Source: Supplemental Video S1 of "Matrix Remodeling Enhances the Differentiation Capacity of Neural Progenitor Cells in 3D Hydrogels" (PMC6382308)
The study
The authors embed NPCs from adult mouse hippocampus (dentate gyrus) in engineered elastin-like protein hydrogels that the cells can degrade, and test how remodeling of the gel affects stemness and differentiation.

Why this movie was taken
It is a functional test of cells kept in a high degradability gel for 1 week in maintenance medium, then 2 weeks in neuronal differentiation medium. Cells are loaded with the calcium dye Fluo-4 AM (brighter when intracellular calcium rises), exposed to 10 µM GABA and imaged immediately. Single confocal plane about 2.5 µm thick, room temperature, one frame every 2 s, clock 00:00 to 07:56 min:sec. Intensity is shown in false colour, apparently blue (low) through green to red (high); no colour key is given. Numbered arrows 1 to 4 mark cells the authors followed. Single panel; scale bar 100 µm.

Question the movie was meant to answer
Does intracellular calcium change in these cells after the neurotransmitter is added, and if so in which cells and with what time course?

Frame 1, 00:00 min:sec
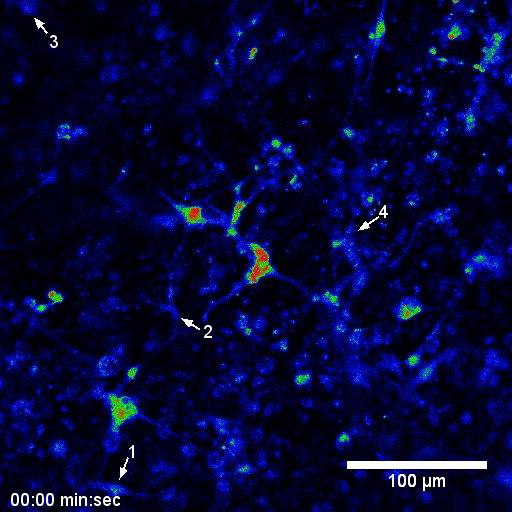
Progeny of adult hippocampal neural progenitors are living inside a protein gel that they can digest, and after two weeks of differentiation several have long, branched processes. Near the middle, a few bright cell bodies extend processes that meet or cross, which fits neuron-like or glia-like cells that have made room in the matrix, though shape alone does not settle identity or prove synapses.

At rest, pumps and exchangers keep cytosolic calcium near 100 nM. In immature neurons studied elsewhere, high NKCC1 and low KCC2 keep internal chloride high, so GABA opening GABA-A receptors lets chloride out, depolarizes the cell and opens voltage-gated calcium channels (PMC9221351). The sign is not guaranteed: in very young adult-born granule cells of rat slices, 10 µM GABA lowered calcium by shunting membrane oscillations (PMC7084234). In mature neurons GABA usually inhibits, and astrocytes can release stored calcium through GABA-B receptors (PMC5758790). A calcium rise caused by GABA would show functional receptors coupled to calcium, but not by itself a mature neuron.

Now, Fluo-4 is strong in a handful of somata and low in most cells, including numbered cells 2 to 4; cell 1 starts a little higher. Because Fluo-4 is not ratiometric, the bright somata may simply hold more dye, or may have high calcium from activity or stress. The small round bodies are probably optical slices of other cells or cell remnants. Imaging began just after addition, so this may not be a true pre-stimulus baseline.

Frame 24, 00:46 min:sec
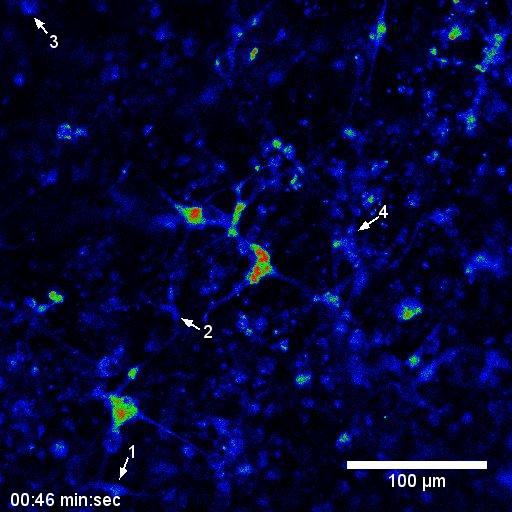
Cell 2 gives a brief, faint calcium rise at about 34 s, on top of an otherwise quiet field. Fluo-4 climbs within about 4 s along the slender process at the arrow and is mostly back about 10 s later, while the thicker process crossing it does not join in. The field as a whole flickers slightly brighter at the same moment, so on its own this event is only probable. Cells 3 and 4 show no rise, and no wave passes between neighbours.

The main trend is downward. Cell 1 and several unnumbered bodies lose Fluo-4, most clearly the compact cell beyond cell 4's branches, while the two brightest central somata hold. Such uneven loss fits cells clearing calcium after a rise that began before imaging, but bleaching, dye leak and slow movement of the gel could each contribute.

GABA-A channels open within milliseconds and the calcium entry that follows depolarization usually appears within seconds, so silence in the other numbered cells probably means that too little GABA has reached them or that they do not respond quickly. A small molecule diffuses about 100 µm through a watery gel in roughly 10 s but needs minutes for 500 µm, so cell depth, which is not given, could explain a delay.

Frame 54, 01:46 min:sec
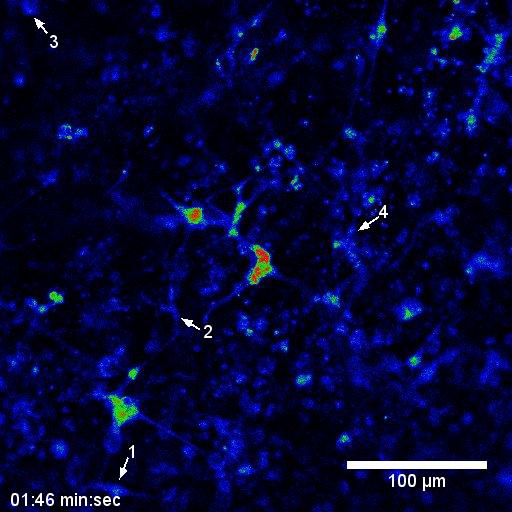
Cell 4 fires a calcium rise that crawls along it. Fluo-4 starts up in the outer process at about 01:06, reaches the branch point near 01:18 and is nearly back to rest by 01:30. The front covers about 30 µm in 12 s, roughly 2 to 3 µm/s. Depolarization would open channels along so short a process almost at once, so this pace suggests that calcium released from the ER triggers release in the next stretch, with entry at the outer end as one possible starter. Neither neuron nor glia is excluded.

Cell 2 repeats its brief rise at about 01:26, some 50 s after its first, which makes the earlier flicker more credible as calcium. Other cells act at their own times: a process near the field edge brightens for about 14 s around 01:02, and a small branch beyond the triangular soma's long process switches on at about 01:12 and fades by 01:40. That last cell is about 160 µm from cell 4, with no front crossing between them.

One body in the cluster on the far side of the central somata falls from high Fluo-4 between about 01:20 and 01:46. Cells 1 and 3 show no transient, so activity is sparse and cell-specific. GABA might drive it, but spontaneous events would look the same.

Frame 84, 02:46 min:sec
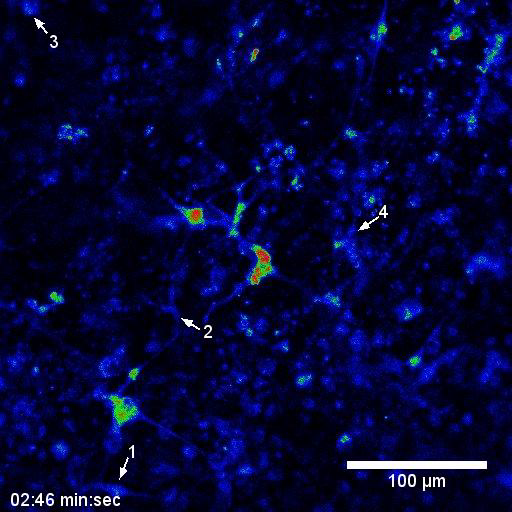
Cell 2 continues to pulse while the other numbered cells rest. Its slender process brightens again at about 02:14, roughly 50 s after the last rise, and recovers within about 20 s. Three similar events at near-equal spacing now look like an oscillation: calcium enters or leaves the ER, pumps clear it, and the source needs most of a minute to recharge or to reach threshold again. Rhythmic depolarization and cycles of IP3-driven store release can both do this.

Cell 4 does not repeat its travelling rise, so that event looks isolated so far. Cell 1 stays near its settled level, and cell 3 only creeps upward. Among unnumbered cells, a faint one about 70 µm from cell 4 rises and falls around 02:06, and another beside the bright central soma does so around 02:34, each without its neighbours.

By the earlier diffusion estimate, GABA should by now have reached cells within roughly 400 µm of the gel surface, so slow delivery explains silence only for deeper cells. Otherwise the silent cells may have few GABA-A receptors, or a chloride gradient that makes GABA too weakly depolarizing to open calcium channels. The bright central somata hold nearly constant Fluo-4, which fits heavy dye loading or a stable high calcium level, not firing.

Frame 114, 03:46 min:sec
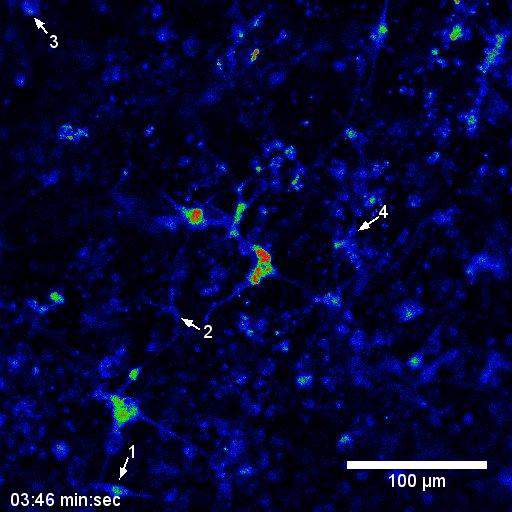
Cell 1 now mounts a calcium rise, slower and longer than cell 4's. Its Fluo-4 is flat at 02:46, starts up at about 03:05, is halfway by 03:16 and peaks near 03:40, well above both its resting level and the level it had when imaging began. Calcium that stays up for about 30 s implies that entry or store release is outpacing the pumps. Lasting GABA-A depolarization could keep calcium channels active; alternatively, ER release through IP3 receptors, as GABA-B signalling triggers in astrocytes, often builds over seconds to tens of seconds. Onset about three minutes after addition leaves spontaneous activity possible.

Cell 2 pulses again at about 03:28, after a longer pause of some 70 s, so its rhythm is loose rather than clock-like. Its brief rise falls inside cell 1's slow one, but cell 2 was already pulsing before, so nothing suggests that one drives the other.

The lower process and round body beneath the triangular soma brighten from about 03:35, some 20 s after cell 1's half-rise. A local signal from cell 1 could do this, but so could a small focus shift, since the soma's other process does not follow. Cells 3 and 4 show no transient.

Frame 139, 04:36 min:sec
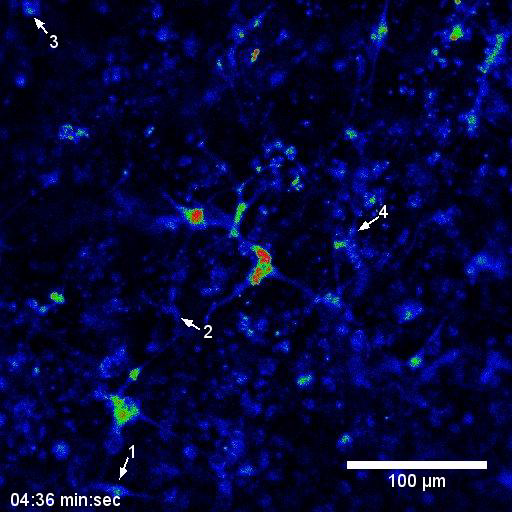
Cell 1 clears its calcium. Fluo-4 in its body stays near the peak until about 04:00, is half down by about 04:24 and close to rest at 04:36. A decline over tens of seconds means that plasma-membrane and ER pumps have only slowly overtaken a waning source, such as desensitizing receptors or stores that are releasing less.

Cell 2 adds another brief rise at about 04:20. The central soma's process toward cell 4's side lights up over about 10 s from 04:06, peaks near 04:18 and is fading by 04:36. A fast rise with a slower fall, spread along the process, fits a calcium transient. The soma itself holds, but it is already so strong in Fluo-4 that a small rise there would be hard to see.

The triangular soma's long process dims gradually over the same interval, and the process below it sinks back. Losing a thin process without any change in its soma fits a slight drift out of the optical plane, although falling calcium cannot be excluded; across the field, gains and losses balance. Cell 3 shows no rise, cell 4 no repeat of its transient, and no wave links the cells.

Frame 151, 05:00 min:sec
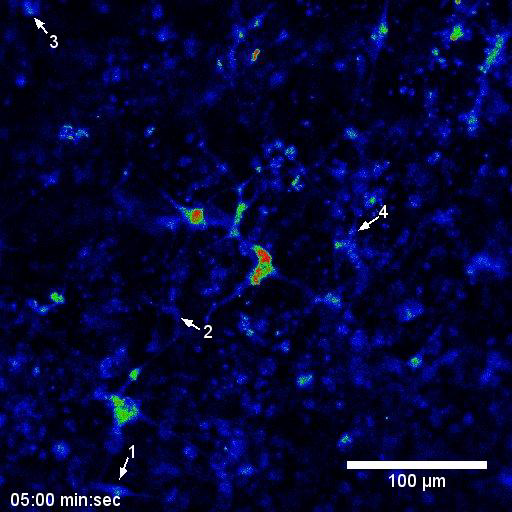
The numbered cells are quiet for these 24 s. Cell 1 has settled at its resting level and does not rebound, so its rise looks like a single slow event, not the first cycle of an oscillation. Cell 2 sits between pulses; given its intervals of about 50 to 75 s so far, silence here is expected rather than a sign that it has stopped. Cell 4's branched part stays faintly visible without a second transient, and cell 3 stays dim.

The central soma's process toward cell 4's side continues to lose Fluo-4, as pumps would remove a finite calcium load, while the field as a whole stays level. A general loss by bleaching or focus therefore does not explain this decline. A faint cell about 70 µm from cell 4, which rose once before near 02:06, rises and falls again around 04:46, so repeated signalling is not confined to cell 2.

The two brightest central somata barely change, but they are poor witnesses: Fluo-4 half-saturates near 350 nM, so if their calcium is already high, or their signal is near the top of the display, a further rise would be hard to see. At five minutes, activity remains sparse and unsynchronized.

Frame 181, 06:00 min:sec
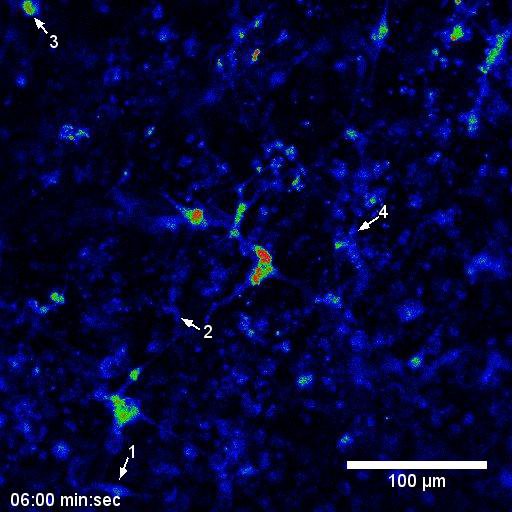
Cell 3 now mounts the strongest calcium rise so far. Its rounded body is dim at 05:00, starts up between about 05:14 and 05:20, is halfway by about 05:50 and still climbing at 06:00. Nearby bodies hold steady, so drift is unlikely to explain it. So slow a climb is not a single burst of firing, which usually raises calcium within a second; it fits entry or ER release that keeps outpacing the pumps, perhaps amplified by calcium-triggered release. Lasting depolarization by GABA could drive it, but onset more than five minutes after addition leaves late delivery, spontaneous activity or stress open.

At the far edge of the field, more than 300 µm from cell 3, an elongated cell carries a calcium wave inward. Fluo-4 rises first at its outer end near 05:10 and spreads about 20 µm along the body in some 14 s, about 1.5 µm/s, a pace that again suggests regenerative store release. A branched neighbour about 65 µm away peaks near 05:14, as the outer end is rising, so the two may share an unseen input from beyond the field.

Cell 2 pulses again at about 05:18. Cells 1 and 4 stay at rest. The near-coincidence with cell 3 is probably chance, since no front crosses between the two edges.

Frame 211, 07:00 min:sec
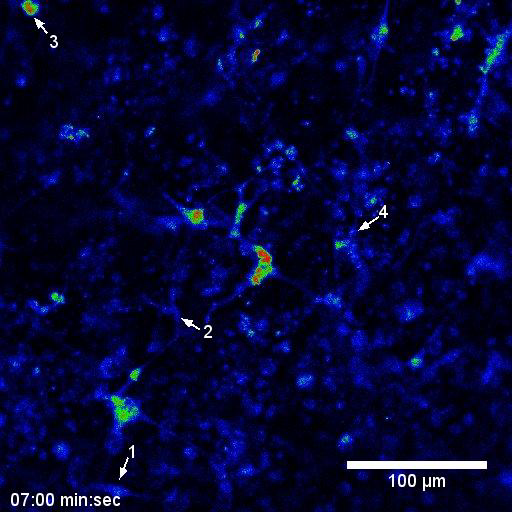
Cell 3 keeps its calcium high instead of clearing it. Fluo-4 in its rounded body climbs a little further until about 06:30, then stays near that level through 07:00, so the rise has become a plateau lasting at least 30 s. Holding it requires continuing entry or store release to match the pumps. L-type channels under lasting depolarization, or store-operated entry after ER release, could do this; GABA-A receptors usually desensitize under steady transmitter, so they probably would not sustain it alone. Failing calcium control in a stressed cell also remains possible, and only recovery would argue against it.

Cell 2 does the opposite, raising calcium along its slender process at about 06:20 and clearing it within about 20 s, as it has repeatedly before. The whole visible stretch, about 45 µm, rises within one or two frames, much faster than the front that crossed cell 4. That fits depolarization opening channels along the process better than a slow ER wave, though neither is proven.

A small cell near the field edge, about 70 µm from the triangular soma, peaks near 06:06 and recovers by about 06:25, its second rise after a weaker one at 01:42. Cells 1 and 4 show no new transient, and cell 3's plateau does not spread to visible neighbours.

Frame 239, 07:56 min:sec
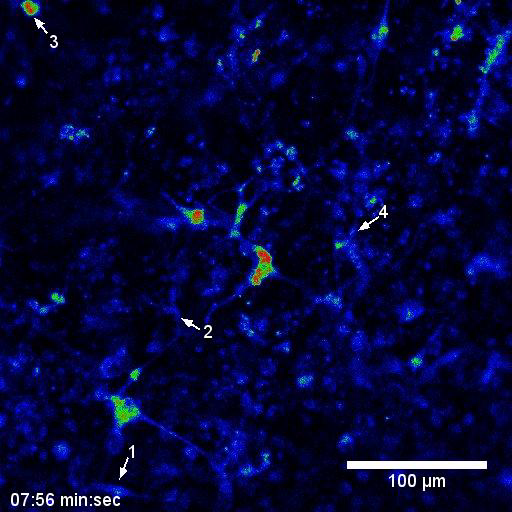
Cell 3 ends the recording without recovering: its Fluo-4 has stayed near its plateau for almost 90 s. Continuing influx or store release must still be matching the pumps, so signalling and failing calcium control both remain possible.

Cell 2 pulses once more at about 07:04, its eighth brief rise in under eight minutes, at intervals of about 45 to 75 s. Cells 1 and 4 show no new transient.

The triangular soma's thin process, about 60 µm long, reappears gradually from about 07:28 and strongly after 07:40. It did not grow now, since growth cones elsewhere advance only tens of micrometres per hour. Its soma does not brighten and the field as a whole brightens slightly, so drift into the optical plane is likely, though a calcium rise confined to the process is not excluded. A small branch about 35 µm beyond its end switches on abruptly at about 07:50. This branch rose in the same way at 01:12, when the process did not brighten, so it probably signals on its own; recording ends too soon to see it fall.

Overall, cell 2 oscillates, cell 4 fires one travelling rise, cell 1 one slow rise, and cell 3 climbs to a plateau. That fits cell-specific signalling, but without a pre-addition baseline it cannot be assigned to GABA.

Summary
Hippocampal progenitor progeny in a gel they can digest have differentiated, and some carry long branched processes. Their cytosolic calcium reflects the balance between entry through membrane channels, ER release and removal by pumps. GABA could raise it by depolarizing immature cells with high internal chloride, or by releasing stores in astrocytes; in very young adult-born granule cells it has also been seen to lower calcium (PMC7084234).

All four numbered cells change, each with its own pattern. Cell 2 oscillates: its slender process shows eight faint rises of about 20 s each, near 00:34, 01:26, 02:14, 03:28, 04:20, 05:18, 06:20 and 07:04. Cell 4 fires once, from about 01:06 to 01:30, as a front that crawls along the process to the branch point at 2 to 3 µm/s. Cell 1 makes one slow rise, starting near 03:05, peaking near 03:40 and ending by about 04:40. Cell 3 climbs from about 05:15 to 06:30 and stays high to 07:56. Several unnumbered cells also rise, some twice. The brightest central somata change little, and no wave crosses the field.

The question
Yes, calcium changes in all four followed cells, with certainty highest for cell 3 and good for cells 1, 2 and 4, whose changes stand clear of noise and are not shared by neighbouring structures. Time courses run from about 20 s pulses (cells 2 and 4) to about 90 s (cell 1) and more than two minutes (cell 3). The movie does not show that GABA caused them: it has no pre-addition baseline or receptor blocker, and onsets range from 34 s to over five minutes. The authors' separate recording without transmitter shows fewer clear rises, which supports an effect of GABA, but it is a different field and contains at least one process-like structure that pulses four times at 35 to 45 s spacing, much like cell 2. Spontaneous activity therefore cannot be excluded for any single cell. Fluo-4 loading itself has induced slow calcium spikes in another brain region (PMC2835761).

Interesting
1. Two speeds of calcium spread coexist. Cell 4's front and a wave in an elongated cell at the field edge (about 05:10 to 05:30) move at 1.5 to 3 µm/s, which suggests regenerative ER release, whereas cell 2's process rises along about 45 µm within one or two frames, which suggests depolarization. The timing is well supported, the mechanisms are guesses. Store depletion, L-type and GABA-A blockers, and faster imaging would separate them.

2. Cell 3 sustains its rise without recovery. This could be prolonged influx, store-operated entry or failing calcium control. The rise is near certain, its cause unknown. Washout, channel blockers and a death dye would test it.

3. Several bodies lose Fluo-4 unevenly from the start, most clearly a compact cell beyond cell 4's branches, while the central somata hold; bright bodies dim more here than in the untreated recording. Some cells may be recovering from a response that began before imaging, but bleaching, dye leak, drift of about 2 µm or a fall caused by GABA are possible. Low confidence. Baseline imaging with a ratiometric dye and z-stacks would test it.

4. The triangular soma's long process is visible at 01:46, faint at 04:36 and clear again at 07:56, so it reappears rather than grows, probably through drift. The small branch beyond its end fired at 01:12 and again at 07:50; since the process did not brighten with the first event, a link is unlikely. Volumetric imaging with a calcium-insensitive membrane marker would test it.

